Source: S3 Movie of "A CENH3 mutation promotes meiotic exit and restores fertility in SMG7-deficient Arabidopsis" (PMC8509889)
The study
The authors ask how Arabidopsis pollen mother cells end meiosis and go on to form pollen. They study plants carrying smg7-6, a partial loss-of-function allele of SMG7 with reduced pollen production, using fixed-cell staining, live imaging and a genetic screen.

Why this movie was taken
It is part of the live description of meiotic progression in smg7-6 pollen mother cells; other movies cover wild type and earlier stages of the mutant. This one covers a late period, after the two normal meiotic divisions. Microtubules are labelled by pRPS5A::TagRFP:TUB4 (tubulin; shown in grey, single panel); DNA is not labelled. A floral bud embedded in agarose was imaged by light-sheet microscopy (10x detection objective, 561 nm laser) every 5 min. The printed clock runs from 0 min to 10 h 10 min; its zero is probably the start of this clip, not of meiosis. Scale bar 20 µm. Many images in the file are repeats (about 124 distinct of 1115).

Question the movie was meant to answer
How are microtubules organised in smg7-6 pollen mother cells during this late period, and does this change over time and between cells?

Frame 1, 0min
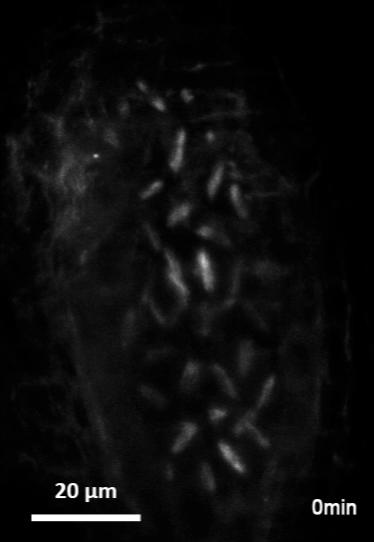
The system is an anther inside a living floral bud, where pollen mother cells (PMCs) sit within somatic wall layers and TagRFP-tubulin reports their microtubules. In wild-type Arabidopsis, two spindle cycles separate the chromosomes. After the second, spindles give way to microtubule arrays radiating from four nuclei, which guide simultaneous cytokinesis into a tetrad. Leaving meiosis requires CDK activity to fall and stay low, and SMG7, better known for its role in RNA decay, helps this happen. The movie asks what the cytoskeleton does in smg7-6 when that exit is impaired.

At clock zero, many PMCs hold their tubulin in compact, mostly straight rods, roughly 4–9 µm long, with little signal between them. These look like spindles rather than the radial arrays expected before cytokinesis. Because this period follows the two normal divisions, they are probably extra spindles, suggesting that the cells have returned to, or stayed in, an M-phase-like state. Their varied orientations and close spacing fit several spindles per cell, but without cell outlines or DNA I cannot assign them or tell whether they carry chromosomes. A few PMCs also show fainter, curved bundles, so organisation may already differ between cells; tilt and depth also alter apparent length and brightness. Around them, somatic cells carry finer, probably cortical, filaments.

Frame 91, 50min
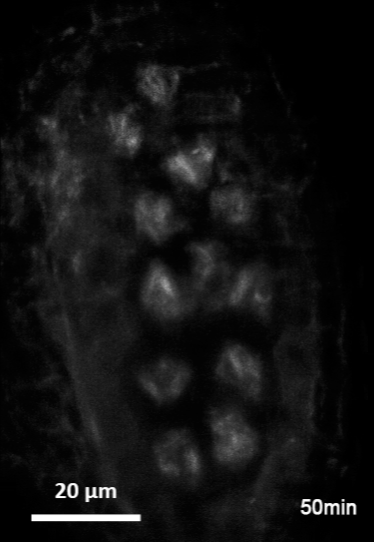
The PMCs leave the spindle state almost together. For the first 30 min, they hold compact rods that tilt and shift only slightly. By 40 min, rods are fewer and fainter in many cells, some joined into V-shaped or angular groups. By 50 min, every visible PMC has replaced them with a broad, fibrous meshwork about 8–10 µm across, with brighter bundles and darker pockets that may be nuclei.

About a dozen cell-sized arrays now occupy the space where more than twenty rods lay, supporting several spindles per PMC.

Such rapid rebuilding fits a drop in CDK activity: spindle microtubules depolymerise and the tubulin regrows through the cytoplasm, probably from nuclear surfaces. The near-synchrony suggests a cell-cycle clock still aligned across the locule. I cannot tell whether chromosomes separated, and no partitions are clear yet. Overall brightness also shifts in somatic cells, so I rely on shape, not intensity.

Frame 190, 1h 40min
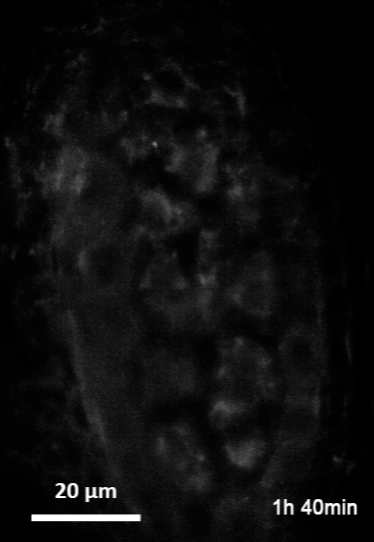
The PMCs first dissolve the bundled meshwork, then redistribute tubulin unevenly. By 1h the bright bundles have faded, and by 1h 10min most PMCs hold a diffuse, finely textured signal that extends further toward the cell edge. Somatic signal has recovered by then but the bundles have not returned, so this is a real loss of organisation. The thick bundles, probably remnants of spindles or of arrays between nuclei, seem to have given way to short, dispersed microtubules and free tubulin.

From 1h 20min, the smooth pattern breaks into patches and peripheral foci around darker areas, perhaps nuclei. In one PMC near the base of the locule, two bright domains separate across a dark cleft between 1h 20min and 1h 40min. This could be cytokinesis starting, or tubulin gathering for another spindle round; without membrane or DNA labels I cannot choose. Neighbours show no such clear split, so the earlier synchrony is probably loosening. No compact spindle rods have returned.

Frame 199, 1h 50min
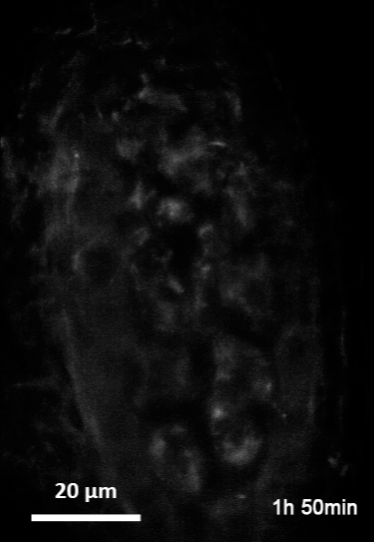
The PMCs are gathering tubulin into smaller, denser clusters, and they do so unevenly along the locule. In its upper and middle part, broad patches persist until about 1h 45min. By 1h 50min they have given way to a round cluster about 5 µm across, an angular one beside it, and a short rod of about 3-4 µm in a PMC just below. Neighbouring somatic cells, probably tapetum, keep their positions and dark nuclei, so a large focus shift is unlikely, though a small one could contribute. This could be early assembly of another spindle round, but one short rod is weak evidence.

The two basal PMCs instead hold tubulin in curved bands around dark interiors, perhaps microtubules around nuclei. In the one that seemed to split, the cleft stays dark, but the lower domain has become a cup and the upper one has shrunk to a small focus. The gap now resembles a rounded interior as much as a boundary, so cytokinesis remains unproven. The locule now looks less synchronous.

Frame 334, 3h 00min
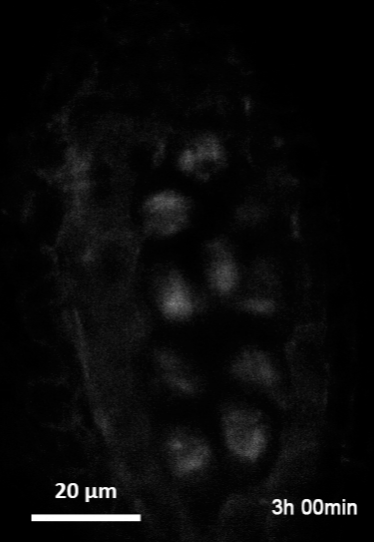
The PMCs build another round of spindles, hold it for about 40 min, then lose it. By 2h, clusters along the locule have become spindle-shaped rods, some beside bundles curving around dark interiors. By 2h 10min to 2h 20min these straighten and sharpen, and more than twenty rods persist to 2h 50min, many meeting at their ends in V-shaped or angular groups, as expected if several spindles share one cytoplasm. So the 1h 50min clusters were early assembly, and my loss-of-synchrony reading overstated a small lag.

By 3h the rods are replaced by diffuse masses about 6–9 µm across. Tapetal landmarks persist, favouring real disassembly, although the blur and the missing upper PMCs suggest a focus shift too.

The two exits are roughly 2h 15min apart, so CDK activity is probably rising and falling repeatedly rather than staying high. Whether chromosomes move remains unseen. The basal PMC's dark cleft was probably not a partition: by 2h, bundles run around its whole rim and link its two sides.

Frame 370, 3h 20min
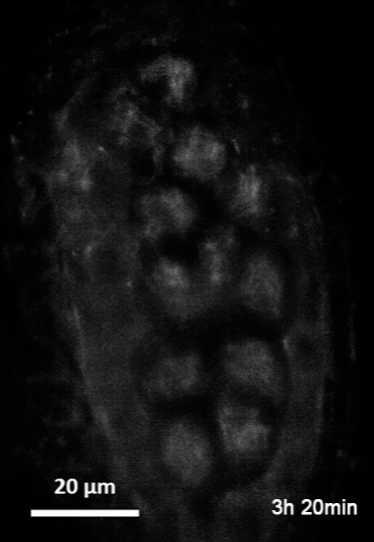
The PMCs complete their second exit from the spindle state and repeat the earlier sequence: bundled arrays first, then dispersal. Just after 3h the upper PMCs are visible again, also with broad arrays and no compact rods. Spindle disassembly was therefore real and locule-wide, and the missing upper cells were only a brief imaging loss.

At first several PMCs hold thick bundles, including a bar across one upper cell and a rim around a darker interior, perhaps a nucleus, in the cell below it. By 3h 10min to 3h 20min these bundles fade into a fine, diffuse texture, most evenly in the lower PMCs. Tapetal signal stays fairly steady, so bleaching alone is unlikely. Probably the remaining bundles are depolymerising into short microtubules and free tubulin, as after 50 min.

Some upper and middle PMCs keep streaks or curved bands, suggesting a modest lag. No clear partition crosses any cell, so this exit has not visibly led to cytokinesis.

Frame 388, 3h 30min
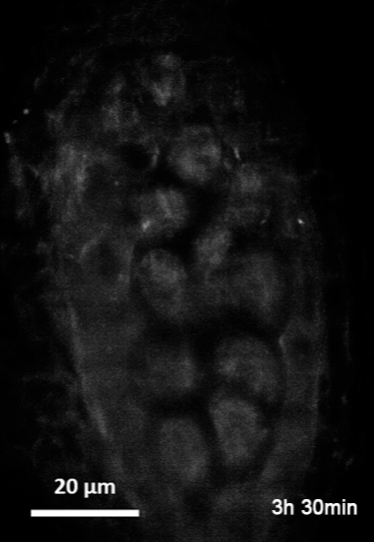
The PMCs stay in the dispersed state between spindle rounds, and a few may be starting to reorganise. Most lower PMCs still hold a fine, even tubulin haze, with no rods and no partition across any cell. One of them, beside the right tapetum, gains a brighter curved band against a darker interior. In the upper locule, one PMC shows dim pockets within its haze, probably nuclei excluding tubulin, while the cell below keeps a straight bar and gains a small bright focus at its edge by 3h 30min.

The bar could be a leftover bundle, and the focus appears at only one time point, so neither shows spindle assembly. A slight focus shift may contribute, since a tapetal nucleus is now sharper. About 30 min after the first exit, PMCs also began turning patchy, so the timing fits another cycle, but does not yet establish one.

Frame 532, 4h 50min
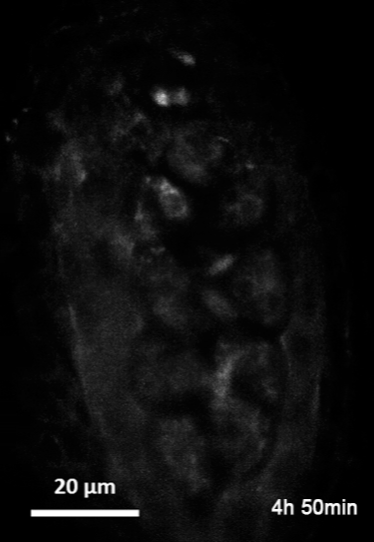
The PMCs enter another round of spindle assembly, after a longer and less synchronous gap than before. Until about 4h they keep mostly diffuse tubulin; the small focus seen at 3h 30min was gone by 3h 40min, so it was not the start. From 4h 10min, an upper PMC gathers tubulin around darker interiors, and by 4h 40min to 4h 50min it has an oval shell about 5–6 µm across. This is probably microtubules collecting around a nucleus, as plant cells do before their spindles form.

By 4h 50min the topmost PMC has drawn its peripheral bands into compact clusters, and a mid-locule PMC holds two short rods, the longer about 5 µm. A lower PMC builds a curved band, while others stay hazy. A focus shift may contribute, since the left tapetal nucleus has faded.

Clusters returned about 1 h after the first exit but about 1 h 40 min after this one, so CDK activity may be rising more slowly and unevenly between cells.

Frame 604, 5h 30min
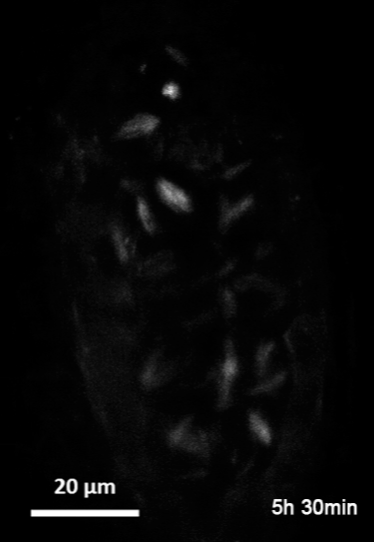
The PMCs complete a third round of spindle assembly, and several nuclei appear to show how it happens. In the upper locule, the oval shell seen at 4h 50min collapses within 10 min into a dense rod with a tail, then becomes a tapered spindle about 8 µm long by 5h 30min. Just above, a ring at 5h becomes a shell at 5h 10min, a compact mass at 5h 20min and a spindle at 5h 30min. In a PMC across the locule, two fainter rings at 5h, about 4 and 6 µm across, shrink into a rod by 5h 10min and an angular mass that straightens by 5h 20min to 5h 30min. Microtubules probably gather on the nuclear envelope, then collapse inward and become bipolar once it breaks down, as in other plant cells without centrosomes.

The two mid-locule rods persist, so they were real spindles. Most lower PMCs turn haze or bands into rods between 5h and 5h 20min, while one upper PMC stays diffuse and a mid-right one keeps a curved band. CDK activity has probably risen again throughout most of the locule, but with lags of 20–30 min or more. Spindles first formed about 3 h after the previous round began, so the cycle continues.

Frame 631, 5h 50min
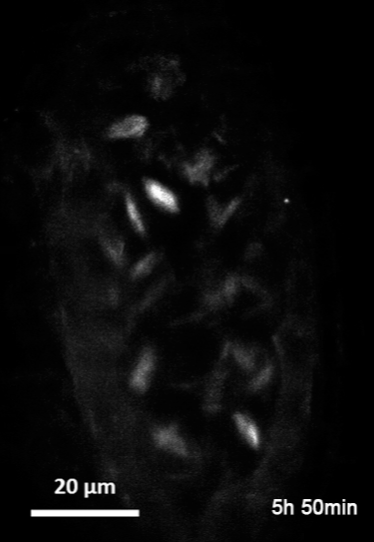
The PMCs now overlap in opposite phases of the third round: one appears to leave the spindle state while another is still entering it. In the topmost PMC, which gathered tubulin among the first, a dense 3 µm focus, perhaps a spindle seen end-on, swells and dims by 5h 40min. By 5h 50min, it has become a diffuse mass about 8 µm across and the small rod above it is gone, as in earlier exits.

The upper PMC that had stayed diffuse instead draws its haze into curved bands, then into an angular cluster by 5h 50min, probably early spindle assembly. Lower on the left, two blurred patches sharpen into rods of about 5 and 8 µm.

The large upper spindles persist without lengthening or splitting, so no anaphase is visible. The long central bar fades, through disassembly or a focus shift. CDK activity probably cycles separately in each PMC, with its timing increasingly uncoupled.

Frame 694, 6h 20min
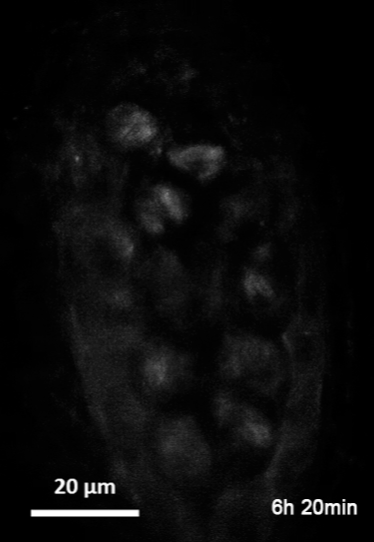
The PMCs make their third exit from the spindle state, now spread over at least 30 min. The lower-right PMC and the basal one turn hazy around 6h, while the lower-left spindle stays compact until about 6h 10min before blurring. The two large upper spindles become shorter and wider rather than elongating, and by 6h 20min one is a fibrous round mass about 9 µm across. The other ends as a band beside a fainter one, roughly where its thin neighbour dissolved, so both spindles probably shared one PMC. Falling CDK activity probably releases the spindle microtubules to regrow through the cytoplasm.

The lagging upper PMC has not made a spindle: its angular cluster becomes a T-shaped bundle, then a shell around a dark interior. My early-assembly reading is therefore unconfirmed. A mid-right PMC still holds short paired rods.

This exit comes about 3 h after the second, versus 2h 15min before, so the cycle is probably slowing and desynchronising. No partition is visible.

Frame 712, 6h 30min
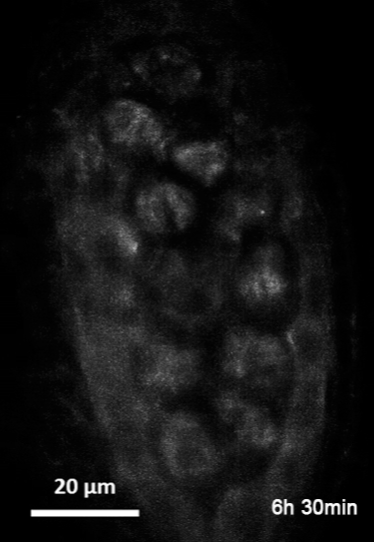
The PMCs finish their third exit from the spindle state, as the stragglers join. The mid-right PMC, last to hold short paired rods, broadens them into a fibrous mass about 8 µm across, and the lower-left spindle remnant dissolves into haze. Somatic cells brighten too, so shape, not intensity, shows the change: microtubules are probably being released from spindles and regrowing through the cytoplasm.

In the upper PMC with two bands, the brighter band fades and the two become similar fibrous halves, with a narrow dark cleft reaching in from one edge. This could be tubulin around two nuclei or an early partition, but a similar cleft in the basal PMC was soon bridged by new bundles, so I would not call it cytokinesis.

The lagging PMC's shell fills with diffuse tubulin without a spindle having been seen; it may have skipped this round, or assembled one out of focus. The basal PMC now shows a rim around a darker interior, probably a nucleus.

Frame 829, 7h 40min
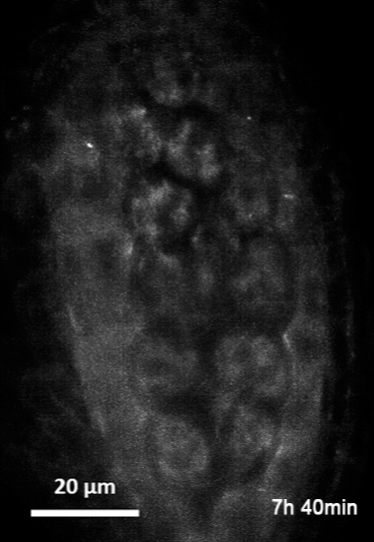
The PMCs remain between spindle rounds, but several move from dispersed tubulin to patches around darker pockets. In the upper PMC with two halves, the cleft is lost by 6h 50min, so it was not a lasting partition. By 7h its tubulin gathers into a bright band near one edge, and from 7h 10min into clumps around dark pockets that persist to 7h 40min. These are probably several nuclei excluding tubulin while microtubules collect around them.

The wedge-shaped PMC above keeps a dense fibrous array until 7h 20min, then breaks into lobes by 7h 40min. The mid-right PMC fades to haze by 6h 50min, while the lower-right cells slowly develop dark pockets.

No spindle rods have formed more than an hour after the third exit, and two readings remain. Patches preceded spindles in earlier rounds, so CDK activity may be rising again. But wild-type PMCs imaged with the same reporter also turn lobed 2–3 h after their last spindles, just before dividing into tetrads, so the lobes could instead be the start of cytokinesis. No continuous partition is visible yet.

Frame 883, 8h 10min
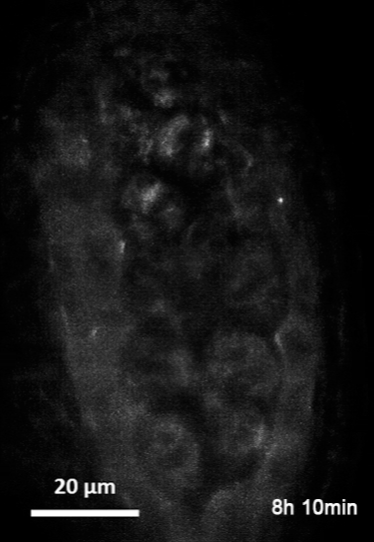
Some PMCs probably begin to divide into separate compartments, about 2 h after leaving their last spindles. In the PMC below the wedge-shaped one, patches resolve by 8h into three rounded bodies about 4–6 µm across with dark gaps between them, and tubulin in the largest draws into a short bar about 5 µm long. Three bodies in one plane is what a tetrad typically shows, since the fourth is usually out of focus (PMC6559805). By 8h 10min a narrow oblique dark line also crosses the mid-right PMC, whose tubulin was continuous at 7h 40min. The basal PMC holds two ring-like arrays, probably around nuclei.

The wedge-shaped PMC remains ambiguous. Its lobes first form an arc around a dark interior, then by 8h 10min a curved band about 8 µm long facing a rod of about 5 µm. This could be early spindle assembly as CDK activity rises, or tubulin between nuclei, but neither array is clearly bipolar.

Somatic cells dim by 8h 10min, so shape is the safer guide. Cytokinesis best fits the new gaps, but no membrane or wall label shows a finished partition.

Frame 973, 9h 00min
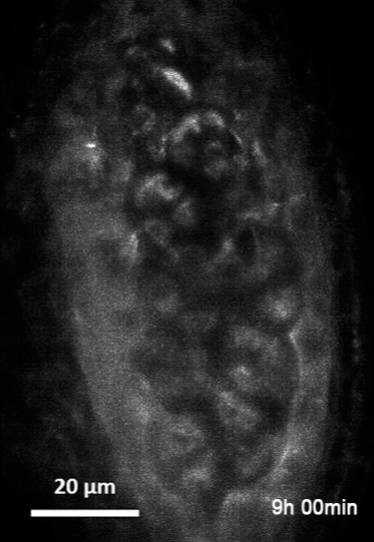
Cytokinesis probably spreads through the locule, while the topmost PMC builds another spindle. The mid-right PMC separates along its dark line into two rounded bodies, roughly 6–8 µm long, by 8h 20min, and the basal PMC into a shell and a cap by about 8h 30min. Both gaps stay open to 9h. Signal in the mid-right gap drops to about 40% of that in the flanking bodies, much as between wild-type tetrad cells. The three bodies of the PMC below the wedge-shaped one also stay apart, and the bar in the largest opens into a cap, then a shell about 5–6 µm across. The shells are therefore probably microtubules around nuclei of new compartments. In the wedge-shaped PMC the short rod is gone by 8h 20min and the band becomes a scalloped arc over dark pockets.

In the topmost PMC, an oval shell at 8h 30min collapses by 8h 40min into a tapered, spindle-like rod, about 7 µm long and still dense at 9h, repeating the shell-to-spindle change of the third round. CDK activity probably rises again there while neighbours leave meiosis.

Lower PMCs form lobes and short bands by 8h 50min to 9h and may be dividing too. Without a wall label this remains an inference.

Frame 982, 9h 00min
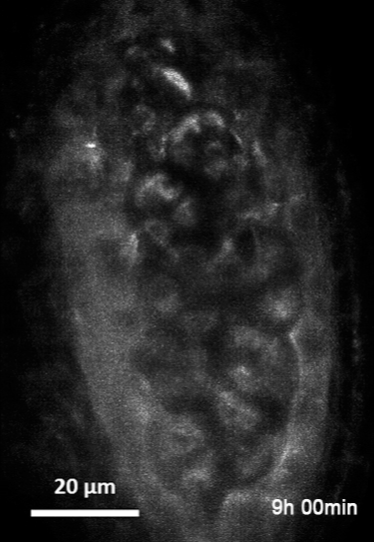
The PMCs show no change here, because this frame repeats the same 9h image: every array matches. It therefore says nothing about whether any of these states is stable or how fast it is changing.

The locule remains as described at 9h. The topmost PMC holds its dense, tapered rod, the wedge-shaped PMC its scalloped arc over dark pockets, and the PMC below its shell beside two rounded bodies, while the mid-right and basal PMCs keep dark gaps between their parts. A spindle-like array thus coexists in one locule with PMCs that have probably begun cytokinesis, consistent with CDK activity being out of step between cells, though tubulin alone cannot show that directly. Whether the gaps last, and whether the undivided PMCs build spindles or partition, needs later time points.

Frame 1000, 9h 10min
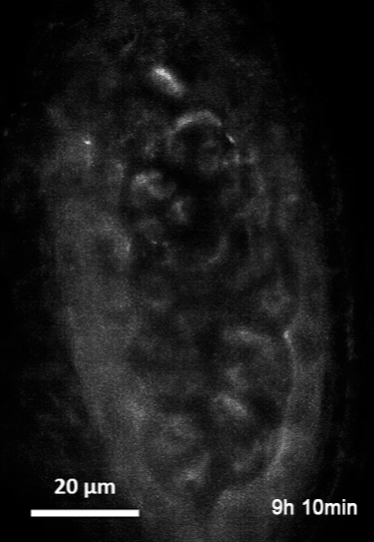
The PMCs keep their probable new compartments apart, while tubulin bundles further in the lower-right PMCs. The two bodies of the mid-right PMC, the shell and cap of the basal one, and the three bodies below the wedge-shaped PMC all stay separated by dark gaps, as expected if cytokinesis has begun. One companion body tightens its patch into an angular cluster.

In one lower-right cell, a broad, fibrous patch condenses by 9h 10min into a short rod about 5–6 µm long, and just above it haze sharpens into a curved band about 8 µm long. Neither is clearly bipolar. The rod borders a dark area beside the tapetum that is darker than the nuclear pockets and closer to the spaces between PMCs, so it probably lines the edge of a cell or compartment rather than starting a spindle. Early spindle assembly remains possible.

The topmost spindle-like rod persists at about 7 µm, blunter and slightly wider, without splitting. In the wedge-shaped PMC, the scalloped arc smooths into one continuous crescent over a fainter ring, probably around a nucleus. Signal dims elsewhere, so shape is the evidence.

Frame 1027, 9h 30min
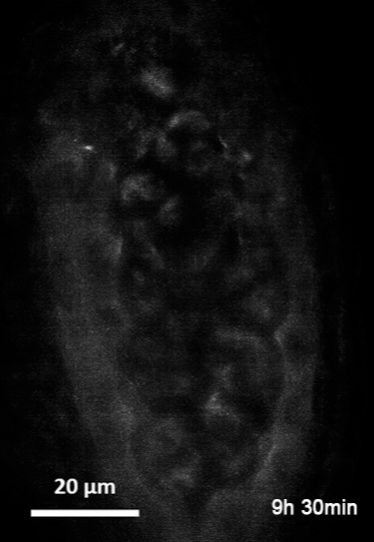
The wedge-shaped PMC probably joins its neighbours in dividing, while the topmost PMC begins leaving the spindle state. From about 9h 20min the wedge-shaped PMC's crescent breaks into a cap and a separate lobe, and with the faint ring beneath they form three units with dark gaps between them by 9h 30min. This resembles the PMC below, which became three bodies more than an hour earlier and still holds them apart, so cytokinesis is probably proceeding cell by cell, though no wall is labelled.

The topmost rod, tapered and dense since 8h 40min, grows progressively wider, blunter and fuzzier by 9h 30min without splitting into two. It has lasted about 50 min, within the 40–70 min of earlier spindles, so falling CDK activity is probably loosening its microtubules. The whole tissue dims, so its shape is better evidence than its brightness.

In the lower-right PMC, the short rod becomes a wedge by 9h 20min, then an angular, branched bundle along the edge of the dark area, pointing toward a fainter patch. The curved band above it thins and spreads along an arc. Neither becomes a spindle; they are probably microtubules beside nuclei or along compartment edges.

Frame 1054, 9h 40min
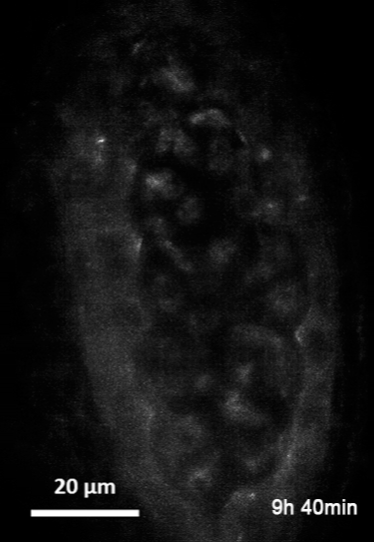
The topmost PMC continues to leave the spindle state, while most of the others hold bundled microtubules in separate compartments. The topmost rod frays into a fainter, fibrous patch without dividing into two, which supports the exit reading: its microtubules are probably being released as CDK activity falls.

In the PMC with the shell, the three bodies remain apart. Tubulin in the largest draws into a denser, irregular cluster, while a companion rounds up around a slightly darker centre, probably a nucleus. The compartments of one former PMC may thus organise their microtubules independently. In the wedge-shaped PMC, the cap, lobe and ring stay separated by dark gaps, which strengthens the reading that it is dividing. In a mid-left PMC, an oblique band about 7 µm long sharpens by 9h 35min but softens again by 9h 40min, so it is not a stable spindle.

The lower-right angular bundle loses its sharp branches and becomes a blunt wedge, still separate from its neighbour. The tissue has drifted sideways and focus may have shifted, so small new patches prove little. The lasting gaps are better evidence, although no membrane or wall is labelled.

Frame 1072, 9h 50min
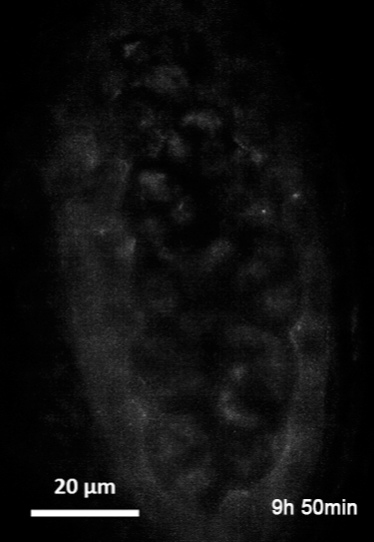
The topmost PMC finishes leaving the spindle state, while the PMCs that have probably divided keep their parts separate. The topmost patch spreads into a rounded haze about 8 µm across without having split, matching earlier exits. Its neighbours look different: the wedge-shaped PMC holds a cap, a lobe and a faint ring with dark gaps between them, and the PMC below keeps a compact cluster beside a rounded companion. The gap through the mid-right PMC has now lasted about 1h 30min, far longer than the transient cleft seen in a basal PMC before the second spindle round, so a real partition is more likely.

In the lower-right PMC, the blunt wedge hollows along one side and thins into a crescent that, with the small patch above it, curves for about 10 µm. The area it faces is darker than nuclear pockets and closer to the spaces between PMCs, so these microtubules probably follow the edge of a cell or compartment rather than surround a nucleus or build a spindle.

The mid-left oblique band softens, and tubulin in the basal PMC's lower body spreads along the gap. Overall dimming and possible focus drift weaken those two changes.

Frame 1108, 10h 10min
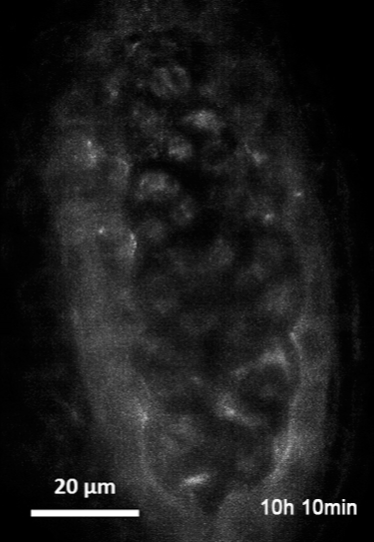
The basal PMC may assemble another spindle inside one of its compartments as the clip ends. Its lower body has been separated from the shell above by a dark gap since about 8h 30min. From 10h its loose tubulin tightens, then narrows into a dense, tapered rod about 5 µm long by 10h 10min. If this is a spindle, the M-phase-like cycle can continue even after cytoplasm has probably been partitioned. It is seen for only about 10 min, however, and a cap viewed edge-on, or the dense patches wild-type cells pass through as tetrads form, could look similar.

Elsewhere the separation persists. The three bodies below the wedge-shaped PMC, the cap, lobe and ring of the wedge-shaped PMC, and the two bodies of the mid-right PMC all remain apart to the end, so these cells have probably undergone cytokinesis, although no wall is labelled. The cluster in the largest body reopens into a cap. The lower-right PMC adds a band of about 9 µm beside the tapetum, and with the older crescent it borders a dark area, probably along compartment edges.

In the topmost PMC, the post-spindle haze resolves into bands between dark pockets, perhaps nuclei. PMCs thus end out of step, some divided and some perhaps still cycling.

